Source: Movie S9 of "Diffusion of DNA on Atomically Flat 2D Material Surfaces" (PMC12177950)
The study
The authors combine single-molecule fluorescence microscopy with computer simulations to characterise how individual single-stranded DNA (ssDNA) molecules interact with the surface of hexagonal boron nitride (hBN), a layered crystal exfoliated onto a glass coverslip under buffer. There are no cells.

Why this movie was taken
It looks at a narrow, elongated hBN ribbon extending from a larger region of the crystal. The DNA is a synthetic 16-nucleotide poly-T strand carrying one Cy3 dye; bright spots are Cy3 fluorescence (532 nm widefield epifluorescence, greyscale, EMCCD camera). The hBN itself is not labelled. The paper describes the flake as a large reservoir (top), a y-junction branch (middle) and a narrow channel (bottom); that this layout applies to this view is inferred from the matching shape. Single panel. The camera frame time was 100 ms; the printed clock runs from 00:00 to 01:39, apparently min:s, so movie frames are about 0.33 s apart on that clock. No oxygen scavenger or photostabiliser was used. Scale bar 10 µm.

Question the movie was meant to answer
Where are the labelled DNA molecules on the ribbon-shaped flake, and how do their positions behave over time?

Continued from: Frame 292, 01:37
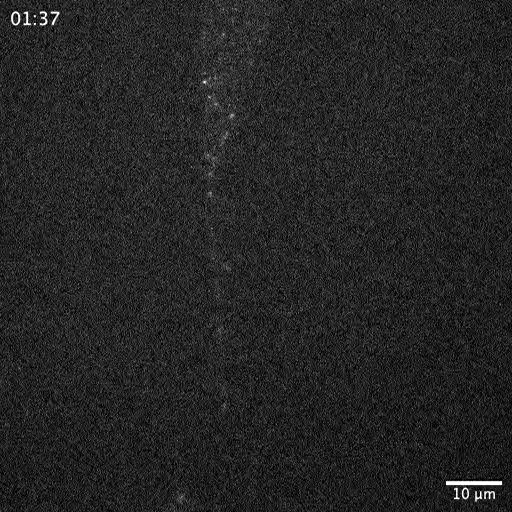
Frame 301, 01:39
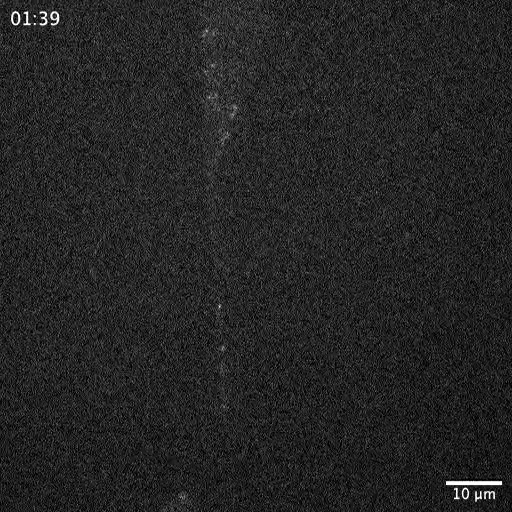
The DNA gives up its stops in the upper channel while others light in the lower channel. The strand that had slid to about 5 µm below the neck is lost just after 01:37, and Cy3 just below the neck fades within about a second by 01:39. At 01:39 two stops about 7-8 µm apart light within one movie frame, and the weak site near the tip sharpens. No spot crosses the more than 20 µm between, so separate losses and captures fit better than flow, though unresolved hopping through the buffer remains possible.

The new opposite-edge stop holds to 01:38, then dims as one nearly 3 µm below, lit for almost the whole movie, persists. Cy3 also returns for about a second at the lost lowest site, so that place probably still binds DNA. The slanting margin keeps its lower sites, including a weak cluster at its foot, to the last frame. The oblique row returns at 01:38, then breaks up, leaving a step edge possible.

The patch beyond the channel persists, supporting a separate hBN fragment. To the end, then, strands are held at traps with very unequal hold times and, between them, wander over a few micrometres with no net direction.

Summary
Short poly-T strands adsorb from buffer onto hBN, probably through van der Waals contact and base stacking, and their Cy3 outlines the unlabelled flake from 00:00 to 01:39: a reservoir, a neck, a 45 µm channel and a short side arm. Strands show two behaviours. Many sit at small fixed traps, likely defects or edge steps, with very unequal hold times. In the channel, a trap about 4 µm below the neck is occupied from the start to 00:59, the mid-channel trap to 00:30, a bright trap 1 µm below the neck from 00:17 to 00:52, and one at 22 µm from 00:49 to 01:20. On the reservoir edge opposite the slanting margin, the lowest site lasts from the start to 01:33 and the next one up is lit almost throughout. Other strands move. Short slides and wandering over about 2-5 µm can be followed at 00:08-00:10, 00:26-00:28, 00:30-00:43, 00:48-00:52, 00:58-01:05, 01:24-01:30 and 01:31-01:34, toward and away from the neck alike. Traps and mobile strands together lose and regain Cy3 without net flow. Unbinding, bleaching and blinking cannot be separated.

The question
Largely answered. Labelled DNA lies overwhelmingly on the flake, throughout the reservoir, in its interior as well as at its margins, and in single file down the channel. Signals on glass are rare, and a recurrent patch beyond the channel is probably another hBN fragment (00:00, 00:17, 00:49, 01:13). Strands either stay pinned at recurring positions or wander a few micrometres along the ribbon between pauses. The clearest paths are the roaming after release from the mid-channel trap (00:30-00:43), the 2-3 µm slide from the 22 µm trap (00:48-00:52) and the 5 µm run toward the neck (01:31-01:34). Neighbouring strands can swap identity unseen, so longer travel cannot be established. The frames show no directed transport.

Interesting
1. Strands in the channel wander with an apparent diffusion coefficient of roughly 0.2-0.4 µm²/s, hundreds of times or more below the study's simulations of a perfect surface. Frequent brief trapping would explain the gap, and some steps may be too fast to see. I am moderately confident in the movement, less in the number. Faster imaging and longer strands would test it.

2. The edges hold DNA unequally. The opposite edge owes much of its excess to two very durable sites. The slanting margin is about one and a half times as densely occupied as the interior in the first ten seconds but not over the whole movie, and several interior sites last just as long. I doubt that edges as such set the hold time. Dwell-time maps matched to atomic force microscopy of the same flake would test it.

3. Some durable spots switch off within a frame or two (slanting margin at 00:23, below the neck at 00:52), while the lowest opposite site goes through a half-bright level (01:33-01:34). A bleaching or unbinding strand fits the first two; two strands or a dim dye state fits the third. Crystal emitters are less likely because pristine hBN in water did not fluoresce in related work [PMC10533396]. DNA-free imaging of the same flake, and dwell times at different laser powers, would distinguish these.

4. Signal on the reservoir falls only about 14% over the movie without a photostabiliser, which suggests resupply from buffer, though low bleaching could contribute. Washing out free DNA, or mixing strands with two dyes, would reveal replacement. A faint haze also lies along the channel; free Cy3 gives a similar haze in the study's own control, so it should not be read as sliding DNA alone.

